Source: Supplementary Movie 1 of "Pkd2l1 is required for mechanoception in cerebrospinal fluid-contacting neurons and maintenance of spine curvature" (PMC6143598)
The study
The authors use zebrafish embryos to study cerebrospinal fluid in the central canal of the spinal cord, the cilia in that canal, and the neurons that contact the fluid.

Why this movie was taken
It is part of the basic description of cilia in the canal. A live 24 hpf Tg(β-actin:Arl13b-GFP) embryo, with no mutation mentioned, was paralysed with α-bungarotoxin and mounted dorsal side up. GFP (shown in grey) labels cilia. The movie is a composite: six vertical strips side by side, each a separate time-lapse of one spinning disk confocal optical section. The planes were filmed one after another, 2 µm apart, from the ventral to the dorsal limit of the canal, so the strips are not simultaneous. Left to right is probably ventral to dorsal, but no label confirms this. Each strip lasts about 15 s at 33 Hz (500 frames), played in real time. No scale bar or clock is printed.

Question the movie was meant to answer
How do cilia behave over time at different dorsoventral levels of the central canal?

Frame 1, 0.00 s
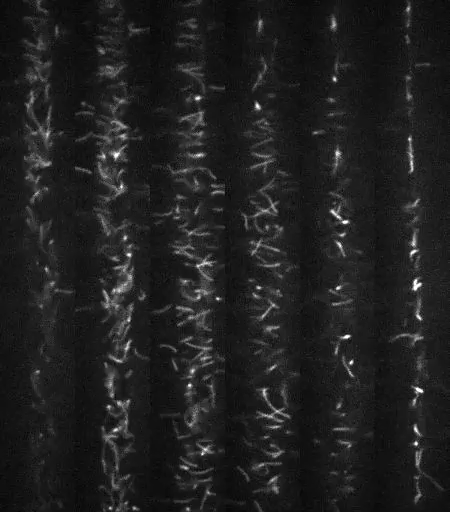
The central canal is a fluid-filled tube along the spinal cord, lined by neuroepithelial cells whose cilia project from their apical surfaces into the cerebrospinal fluid. In zebrafish at this age, other work shows that many of these are single motile cilia, driven by dynein, whose beating helps move the fluid. Neurons contacting the fluid also extend into the canal. Arl13b-GFP marks the ciliary membrane, so it shows motile and immotile cilia alike and does not identify the cell beneath. Paralysis removes muscle twitches, so movement within a plane should mostly come from the cilia or the flow around them. The experiment asks whether ciliary behaviour differs with dorsoventral level.

At this moment the canal is ciliated in every plane. In the probably ventral and middle planes, cilia crowd the lumen, many reaching across it from the walls. In the last, probably dorsal, plane they collapse into a thin broken line, as expected where the walls meet at the midline. Isolated short cilia beside the canal are probably primary cilia of surrounding cells. Some luminal cilia look crisp and others smeared into hazy patches; beating faster than the roughly 30 ms frame could smear them, but so could defocus, and one frame cannot show which cilia move.

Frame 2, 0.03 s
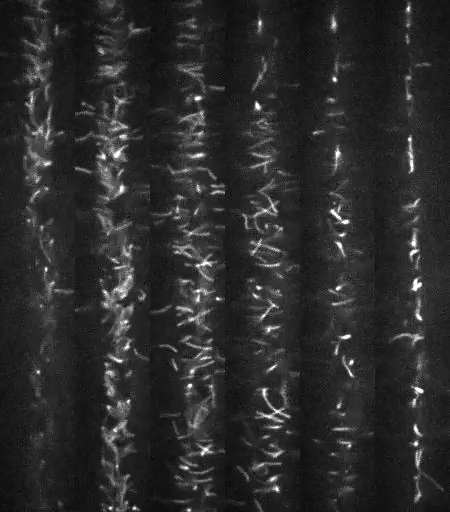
Many cilia in the probably ventral half of the canal are beating: within a single 30 ms frame, those in the first two planes change angle and outline, and some that were distinct strands now spread into hazy fans. Defocus alone would not redraw them this fast, so motion blur now explains at least part of the earlier haze. Dynein sliding axonemal microtubules is the likely motor, although neighbours' flow could push some cilia passively. One interval gives neither beat frequency nor stroke direction.

The motion is not shared by all cilia. In the third plane some luminal cilia shift while a crossed cluster beside them holds its shape, and in the probably dorsal planes most barely change. The short cilia beside the canal also stay put, which rules out whole-embryo movement and fits their being primary cilia. Cilia that look still here may be immotile, slow, or caught at a similar phase of their beat.

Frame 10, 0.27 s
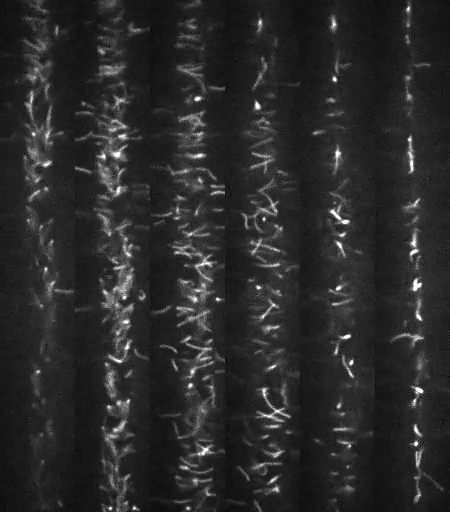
Ventral and middle cilia keep beating while anchored in the wall: over about a quarter of a second they repeatedly change angle and sharpness, but their clusters do not drift along the canal. In the second plane, a compact bright tip spreads into several strokes and then returns to nearly its starting form. A spot in the third plane likewise blurs into haze and sharpens again. Such recurrence favours cyclic, dynein-driven bending over passive drift, though it need not mark a single beat. Other work reports 12–15 Hz or, at 30 hpf, medians of about 38 Hz ventrally and 32 Hz dorsally (PMC6989091), so several cycles fit here, and sampling near 33 Hz can make fast beating look slow.

The third plane's crossed cluster largely keeps its form, so its stillness is harder to attribute to a chance match in phase. The fourth plane's ring-like group of cilia also holds still, but a compact bright particle inside the ring shifts along the canal, free of any wall, so the fluid there is probably moving. In the last plane, the midline cilia barely change. Motility is therefore mixed between neighbouring cilia as well as between levels.

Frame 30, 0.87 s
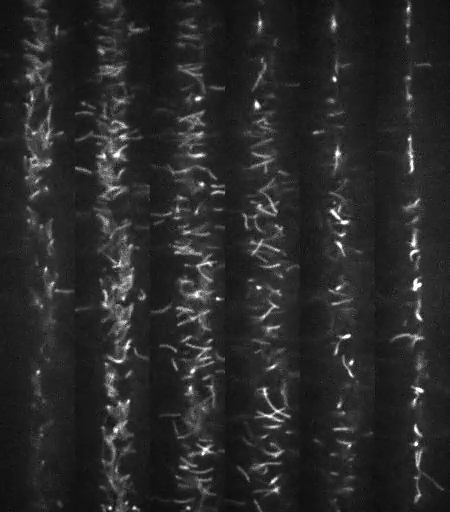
The canal sustains its beating, with no cilium clearly stopping or starting over this 0.6 s. In the two probably ventral planes, cilia sweep repeatedly through the same hazy territories while their clusters stay put, so each haze is probably the envelope of rooted, beating cilia. One cilium in the first plane briefly shows as a long strand lying along the canal, then is lost, probably by bending out of the section.

In the third plane, a spot dissolves and sharpens again beside a long bent cilium and a crossed cluster that keep their forms. If flow were pushing cilia around, these neighbours should sway too, so active dynein-driven bending is more likely for the movers.

The fluid itself is moving: in the fourth plane a compact bright particle leaves the ring-like group and passes the cilia beyond it at roughly half a canal width per second, while those cilia keep their places. It is probably a vesicle carrying Arl13b-GFP membrane; other work finds extracellular vesicles in this fluid and shows that ventrally biased beating drives a bidirectional flow (PMC6989091). The probably dorsal midline cilia hold still.

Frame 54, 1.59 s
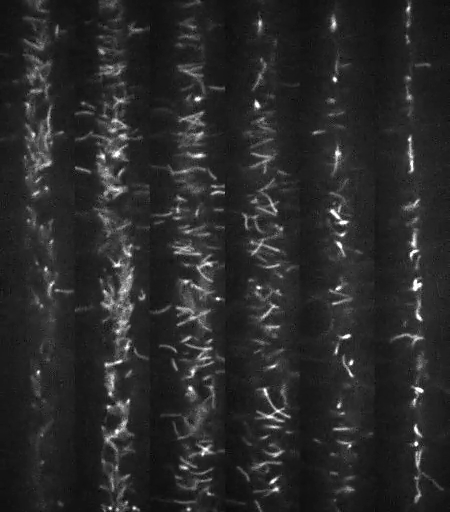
The canal's ciliary activity is in a steady state: the same cilia keep beating from the same anchored sites, with no spread of motility to still neighbours and no common rhythm along the canal. In the two probably ventral planes, the crowded cilia keep redrawing within fixed territories, as expected of rooted axonemes bending cyclically.

In the third plane, a hooked cilium or small group keeps appearing in a similar form for about a quarter of a second, then shows as separate strokes and haze. It may have altered its beat or tilted out of the section, but a fast beat drifting in phase against the camera would look the same, so this is not clearly a start of motility. The long bent cilium nearby keeps its shape throughout.

In the fourth plane, the drifting particle slows and stalls beside one wall, where flow should be slowest, while the cilia there stay put. In the fifth plane, two neighbouring cilia hold a V with no rapid redrawing, so vigorous beating is not evident that far dorsally. The midline cilia of the last plane remain still.

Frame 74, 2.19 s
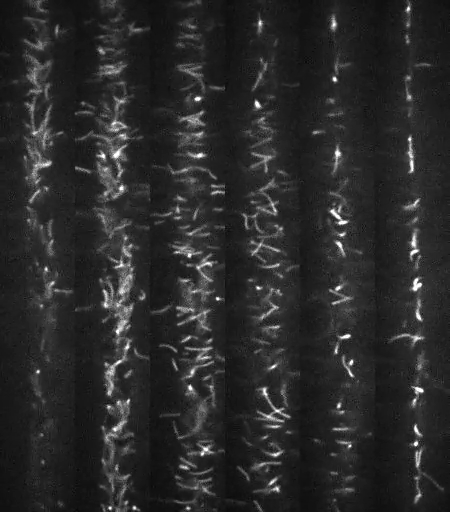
A cilium in the second plane changes posture while the fast beaters around it carry on. It had lain across the lumen; it tilts gradually and by about 2.2 s has tipped into a lengthwise bow, finishing the change in roughly 0.15 s. The hazy fan beside it keeps its outline, as expected of a rooted cilium sweeping one envelope. The bowing cilium moves too slowly for an ordinary beat, so neighbours' flow may have pushed it over, or it may have bent itself. In the first plane, strands that lay together along the canal splay into a V, cross and splay again, all within the same site.

In the third plane, a bright spot below the long bent cilium shifts toward one wall, blurs and re-forms, probably a tip or bend passing through focus; the bent cilium stays put. At the formerly hooked site, a stroke swings gradually from oblique to straight across the lumen above a haze, so a slow cilium and a faster one may share that site. Elsewhere in this plane a bright particle drifts along the canal in the same direction as the fourth plane's did.

The fifth plane's pair keeps its V, and the midline cilia remain still.

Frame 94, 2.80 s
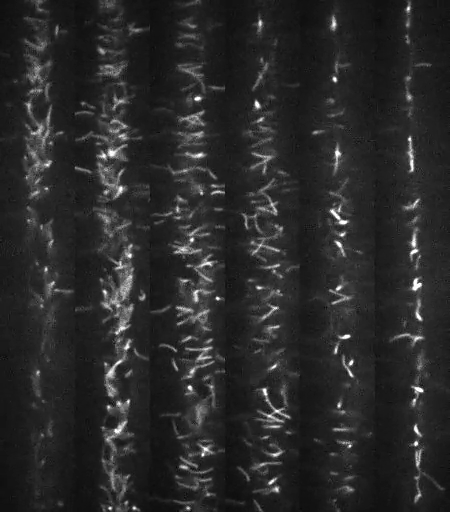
The canal keeps its mixed population of beating and slow cilia, and the third plane's hooked site now shows both at once. Its stroke becomes a hook by about 2.3 s and keeps that form to the end of the interval: the arm across the lumen hardly moves, while its foot flickers between a point and a short stroke from frame to frame. A slow or still arm with a fast-beating neighbour, or one cilium whose tip alone moves quickly, would both look like this; a whole cilium beating vigorously would not keep its arm still.

Below the long bent cilium, a spot sharpens near one wall, dissolves, briefly appears as a curved stroke and then contracts again, probably one cilium bending in and out of the section. The bent cilium and the parallel pair beside it hold still, although bright particles are drifting along the canal in the third and fourth planes, so this flow does not visibly bend them.

In the second plane, the newly bowed cilium keeps its lengthwise posture. In the first plane, strands splay and now bow around a dark gap without leaving their site. The fifth plane's V and the midline cilia hardly change.

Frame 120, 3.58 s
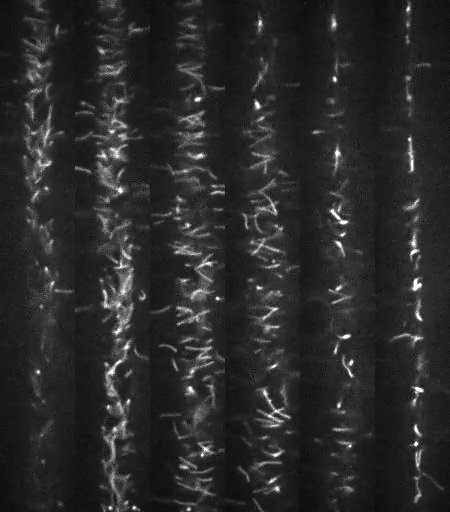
The canal's motile cilia keep cycling, and one in the third plane shows a clear rhythm: its tip goes from bright point to short stroke or haze and back again and again at one site. Over the whole recording this site has an apparent rate of about 5 Hz. At 33 Hz sampling that could equally be a beat near 28 or 39 Hz, and 39 Hz would match the median reported for ventral cilia at 30 hpf (PMC6989091). In the second plane, a dense cluster splays into strokes, draws into a V, merges into haze and splays again, probably many beats sampled at drifting phases. Further along that plane, cilia lie close together along the canal.

In the third plane, the spot below the long bent cilium still alternates between haze, a sharp point and a short stroke as the bent cilium holds still. Bright particles drift along the third and fourth planes toward the same end of the canal, past cilia that stay rooted.

The fifth plane's pair holds its V until the last tenth of a second or so, when one arm starts to fade, more like a slow tilt than a beat. The last plane's midline cilia still do not visibly move.

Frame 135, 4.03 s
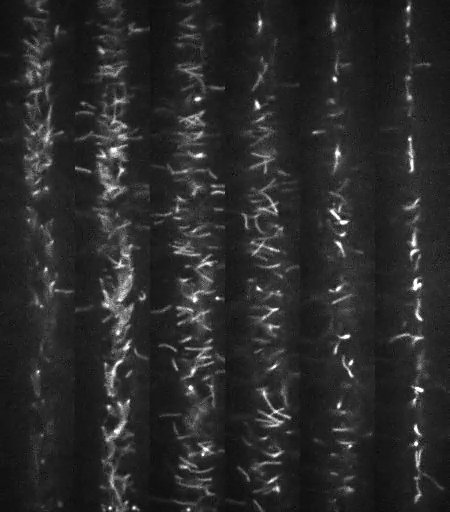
The canal's beating cilia remain active, with no visible recruitment or arrest. The dense cluster in the second plane gathers into a smooth blade along one wall, breaks into strokes and haze, then forms a similar blade about 0.3 s later, again too slow to read as a single beat. Further along the same plane, cilia part around a dark gap, where a curved stroke appears, shrinks to a point and is redrawn, probably as one axoneme bends through the section.

In the third plane, a broad haze near one end of the strip stays in place throughout while cilia around it remain crisp. Defocus of the whole plane cannot explain that, so it is probably the envelope of a cilium sweeping faster than the exposure, though one lying just outside the section might contribute. The hooked group dissolves and then contracts to a bright point, still without leaving its site.

In the fifth plane, one arm of the V shortens over about a quarter of a second to a stub beside its bright neighbour, while the other stays straight. It has probably tilted out of the section, a slow change rather than a beat. The last plane's midline cilia stay still.

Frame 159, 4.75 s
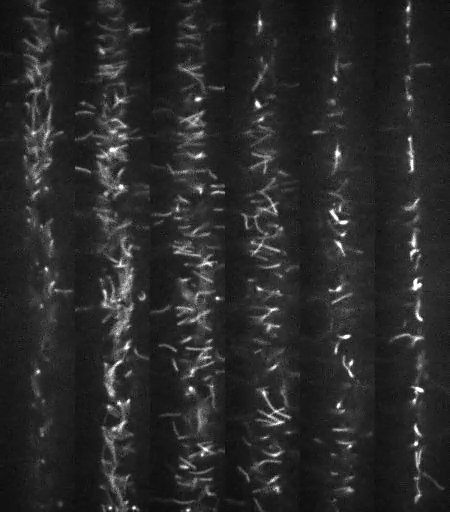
The canal's motile cilia go on beating from fixed sites, and the persistent broad haze in the third plane is now easier to interpret. It keeps its place but changes internally, from a wide smear to a narrower patch with streaks lying along the canal. A still cilium just out of focus should not do this, so a beating cilium is more likely, whether in the section or just beside it. The crisp cilia around it hold their forms.

In the second plane, the dense cluster's blade opens around a gap, partly closes and ends as separate parallel strokes, so the blade was probably a passing alignment of neighbouring cilia rather than a lasting bundle. Further along, the dark gap fills with haze and reopens with a short stroke at its edge.

The fourth plane's large crossed fan holds its arrangement. In the fifth plane, the shortened cilium remains a stub and its partner a straight stroke, so the slow tilt was not part of a repeating beat on this time scale. The last plane's bright midline cilia do not visibly move.

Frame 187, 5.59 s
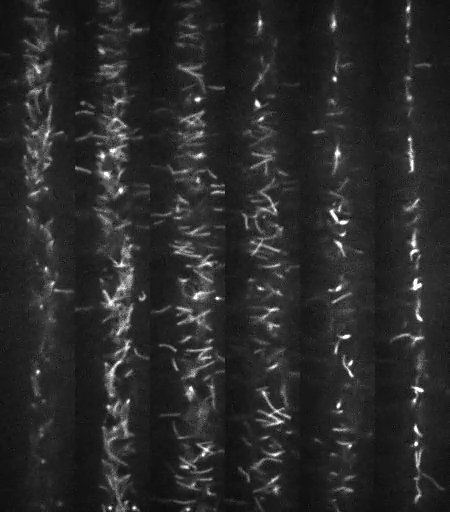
The canal's motile cilia keep beating from fixed sites, and a group in the second plane now suggests that their strokes also carry them through the section. Its cilia form a tangled cluster, one appears as a long curved stroke across the lumen, the cluster turns hazy again, and finally several bright points surround a dim gap. Points like these are probably cilia seen nearly end-on, where Arl13b-GFP along the membrane stacks up along the optical axis. Several at once could mean that neighbours briefly tilted alike, but a single appearance does not show coordination.

In the third plane, the hooked group passes from a faint arc to a stroke across the lumen, then to bright points, again consistent with one continuous beat sampled at drifting phases. The broad haze there loses its streaks but stays in place.

The fourth plane's crossed fan and the last plane's midline cilia remain still, and the fifth plane's pair redraws only slightly, so the mixture of motile and still cilia persists.

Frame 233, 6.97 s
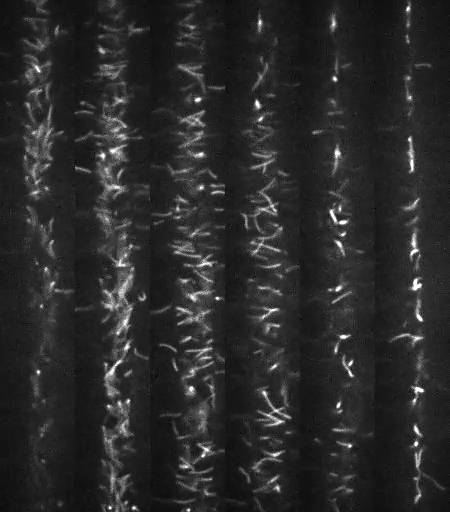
The canal's beating cilia carry on in steady state, and the fluid shows a more complex path. In the third plane a bright particle passes the still crossed cluster in the opposite direction to the other particles, then slows just beyond it, while particles elsewhere in the third and fourth planes keep to the usual direction. Opposing streams may meet here, or the fluid may recirculate; other work reports local vortices in this canal (PMC6989091).

The end-on group in the second plane now looks less coordinated than it might have. Its bright points disperse unevenly into strokes around the gap, and the full ring of points does not reappear. Neighbours that briefly tilted alike by chance explain this best, though sparse sampling could miss a repeat. Further along that plane, beside the dense cluster that keeps shifting between strokes and haze, a small crossed pair largely holds its form, so still cilia sit even among vigorous beaters at a probably ventral level.

In the third plane, the spot below the bent cilium goes from point to haze, briefly an arc, then back to a point, while the adjacent parallel pair stays still. The last plane's midline cilia do not move.

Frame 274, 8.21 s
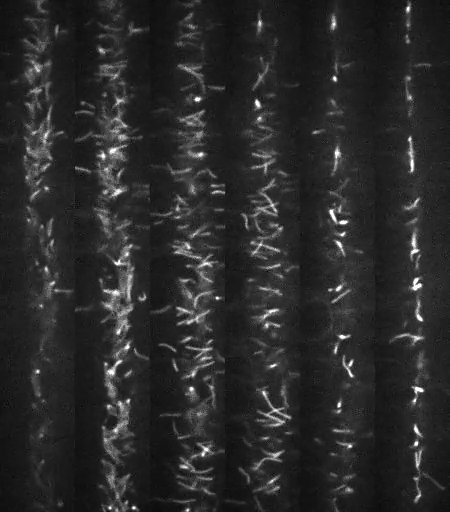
The canal's motile cilia keep beating from fixed sites, and the dense second-plane cluster now shows a preferred posture. For about a second its cilia lie mostly along one wall, forming a blade that bows around a dark gap, broadens, and finally separates into two nearly parallel strokes along the canal. That supports the reading of the blade as overlapping neighbours. Its frequent return may reflect cilia rooted with a lengthwise tilt, which other work describes in this canal (PMC6989091), or simply crowding in a narrow lumen. A small curled cilium just outside the lumen hardly changes, so the tissue is not shifting.

In the third plane, the formerly hooked group goes from a bright spot to haze to a curved loop. Near the still crossed cluster, the particle that had slowed there turns back, drifting past the cluster in the usual direction at about a third of a canal width per second. It is free of any wall and keeps its round shape, so it is carried by the fluid rather than being a cilium's tip, and its reversal suggests local recirculation.

The fourth plane's crossed fan and the last plane's midline cilia remain still.

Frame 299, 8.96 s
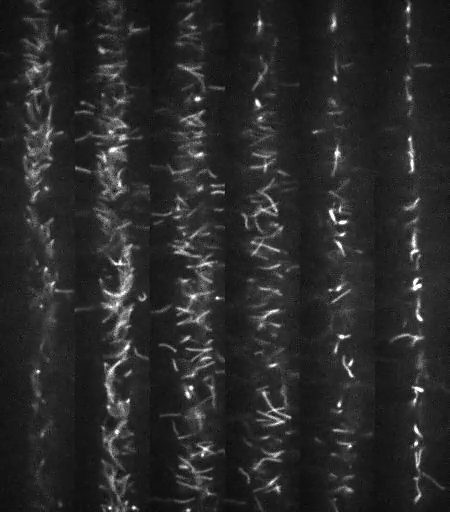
The canal's motile cilia keep beating from fixed sites, and the probably ventral second plane again holds slow and fast cilia in one line. Beside a short, still cilium, the cilium that tipped over at about 2.2 s still lies as a lengthwise bow and hardly changes, while a hazy stretch continuing from its end is redrawn from frame to frame. Whenever that stretch sharpens, the two join into one long curved strand around a dark gap, longer than most single cilia here. The strand is therefore probably a nearly still cilium overlapping a beating one, and its bow does not show that many beaters share a posture. In the dense cluster nearby, the two parallel strokes merge into haze, and a smooth arc across the lumen stands out at the end.

In the third plane, the spot below the bent cilium stays mostly point-like, briefly lengthens and finally looks double, probably one cilium tilting or two overlapping. The broad haze beside it changes texture but stays rooted. The particle near the crossed cluster drifts on past it.

The fourth plane's crossed fan and the last plane's midline cilia remain still.

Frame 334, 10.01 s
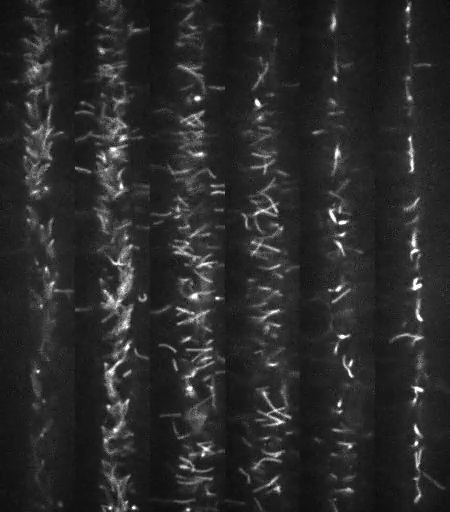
The canal's motile cilia keep beating from fixed sites, and the long strand in the second plane is a composite: its bowed upper part keeps its place while the hazy stretch continuing it breaks up, lines up again and shortens within about half a second. A nearly still cilium overlapping a beating one explains this. Further along, a curved stroke forms around a dark gap as the adjacent haze clears, then turns oblique. The smooth arc across the dense cluster has given way to a starburst of strokes that recurs until the end, so its lengthwise posture is a preference rather than a fixed state.

In the third plane, the broad haze narrows to a streak lying along the canal, then fills out to a wide fan, strengthening the case for a beating cilium there. Nearby, a V of cilia at one wall holds still while the strokes facing it are redrawn until the two form an X, so motile and still cilia can share a site. Another bright particle drifts along this plane in the usual direction.

The fourth plane's crossed fan and most midline cilia remain still.

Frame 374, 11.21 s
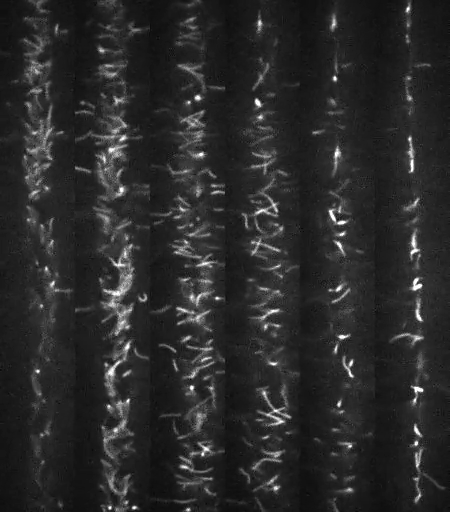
The canal's motile cilia keep beating from fixed sites in the probably ventral and middle planes, while the last, probably dorsal, plane stays quiet. Its midline cilia, including a small group of two bright, differently angled strokes, keep their forms throughout, so beating is not evident at that level.

In the second plane, the dense cluster's starburst recurs for about a second before a stroke across the lumen replaces it, beside a crossed pair that does not visibly move. Elsewhere in this plane, cilia repeatedly bow around dark gaps, probably fluid-filled lumen left between bent or overlapping cilia from the two walls.

The third plane's broad haze dims, refills and narrows with new streaks, still rooted. A bright particle drifts past the crisp cilia of the same plane in the usual direction without visibly displacing them, so the steady flow seems too gentle to bend these cilia much. The fourth plane's crossed fan shows no clear change.

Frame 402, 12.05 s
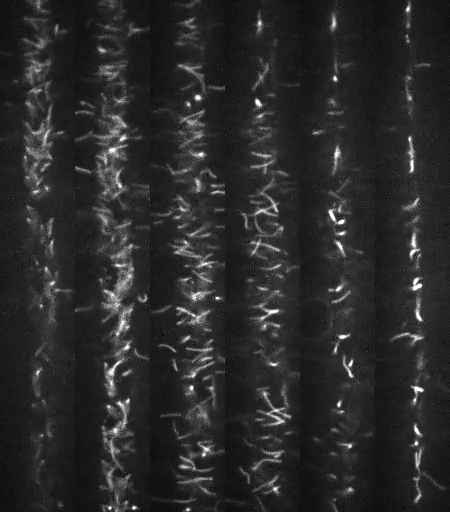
The canal's motile cilia keep beating from fixed sites, and the last plane's midline cilia still hold their forms, so the contrast between levels persists.

In the second plane, a lengthwise blade lasts the whole 0.8 s along one wall, while cilia at its end close into a loop around a gap, form a rung across it and then blur. Lasting over many likely beats, the blade again fits a shared lengthwise tilt or crowding, with individual cilia still moving within it; sampling close to the beat frequency could also make it look more lasting than it is.

In the third plane, the spot below the long bent cilium dissolves, then reappears as a short stroke lying along the canal; the bent cilium and parallel pair beside it stay put. A bright particle further along this plane drifts in the usual direction at about half a canal width per second, so these cilia hold their shapes in moving fluid. The broad haze loses its streaks but remains rooted, and the fourth plane's crossed fan is unchanged.

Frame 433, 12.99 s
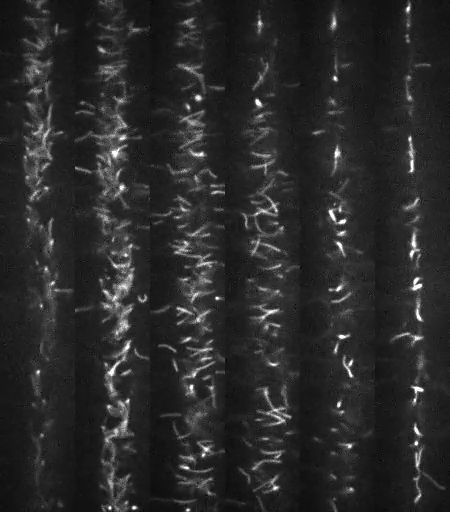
The canal's motile cilia keep beating from fixed sites, and the third plane's broad haze shows a beating and a still cilium side by side. The haze fills a roughly triangular patch, brightens into a streak or dims, and refills. Its straight, sharper edge does not take part: a dim straight line lies there in the same place with nearly constant brightness, most obvious when the haze behind it weakens. That edge is therefore probably a still cilium lying across the territory of the beater, not the limit of a sweep. The long bent cilium and parallel pair nearby still hold their shapes.

In the second plane, the nearly still bow beside a short cilium persists, while cilia further along bow around the dark gap, straighten, form a smooth arc and end nearly enclosing it. Their return to bowed forms fits overlapping beaters in a narrow lumen, without showing coordination.

The fourth plane's crossed fan has changed little, and the last plane's midline cilia add no clear new motion.

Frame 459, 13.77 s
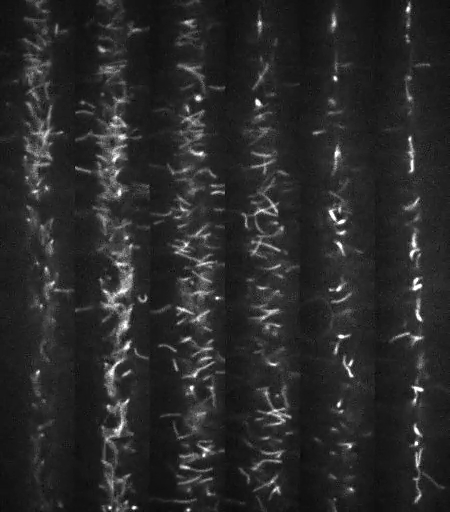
The canal's motile cilia keep beating from fixed sites. In the second plane, a bright point stays at one spot near the lumen's centre for about 0.6 s while the strokes around it are redrawn, then gives way to oblique strokes. A tip sweeping through focus should not hold for that many likely beats, so this is probably a place where cilia overlap or a cilium's base seen end-on; sampling at similar phases could also prolong it. Further along, the dense cluster keeps its lengthwise blade against one wall, bordering a dark gap, as rungs across the lumen are redrawn, which again fits a shared tilt or crowding.

In the third plane, the formerly hooked group spreads into a rounded haze, briefly resolves into a point and short strokes, then blurs again, while the crossed cluster beside it holds its shape. The broad haze further along narrows around a streak but remains rooted.

In the fourth plane, a bright particle emerges beside the crossed fan and drifts between its long arm and the facing cilium in the usual direction. The fan's middle strokes begin to draw together slowly, with no fast beat. The last plane's midline cilia show no clear new motion.

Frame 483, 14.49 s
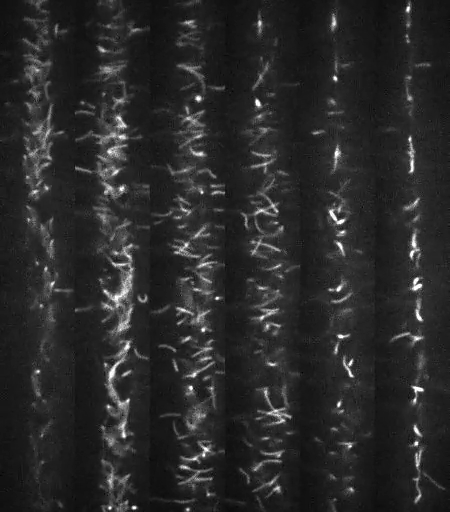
The canal's motile cilia are still beating from fixed sites near the end of the recording, with no visible fatigue, recruitment or arrest. In the second plane, crossed strokes at one end of the dense cluster's blade merge with it into a smooth crescent around the dark gap, which then lasts about 0.35 s with changing texture. Further along, the nearly still bow again joins the beating stretch beyond it into one long curve, while a nearby loop dissolves into haze. These curves are probably overlapping neighbours, since each spans more than a typical cilium, and do not show coordination.

In the third plane, the V of cilia at one wall stays still while a bright particle brightens among the strokes facing it and then drifts clear, against the usual direction. An earlier particle took the same detour here, so the fluid probably recirculates beside this cluster. The broad haze widens but remains rooted.

The fourth plane's crossed fan continues to draw together slowly, and the last plane's bright midline cilia hold still. Over some 14 s, rapid beating has stayed commonest at the probably ventral levels.

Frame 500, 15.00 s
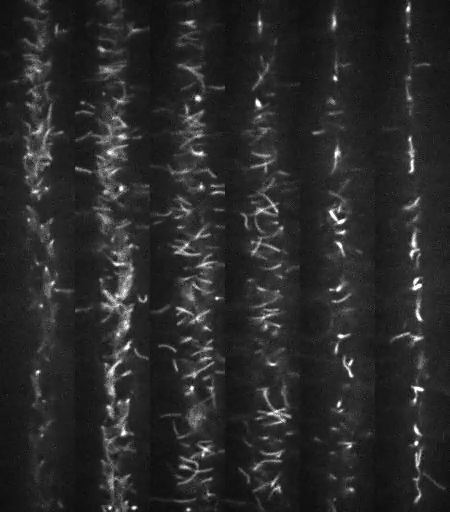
The canal's motile cilia are still beating from fixed sites as the recording ends, and the third plane's broad haze gives a rare view of the bending behind it. A curled stroke briefly resolves inside the haze, then spreads into a wide patch and a smaller, denser one at the same site. The curl is probably one bent axoneme caught at a slower phase of its stroke, though overlapping cilia could look similar. Nearby, strokes facing the still V are redrawn, and the particle that left them now lingers just beyond.

In the second plane, the crescent's smooth end separates into crossed strokes, while the stretch beyond the nearly still bow shortens and straightens. Both changes support overlapping cilia rather than single long ones.

The fourth plane's crossed fan ends with its middle strokes drawn together, a slow change without fast beating, and the last plane's bright midline cilia remain still. The recording therefore supports mixed motility at several levels, most vigorous at the probably ventral ones. Drifting particles also show moving fluid in the middle planes, though the sampling does not settle the beat frequency.

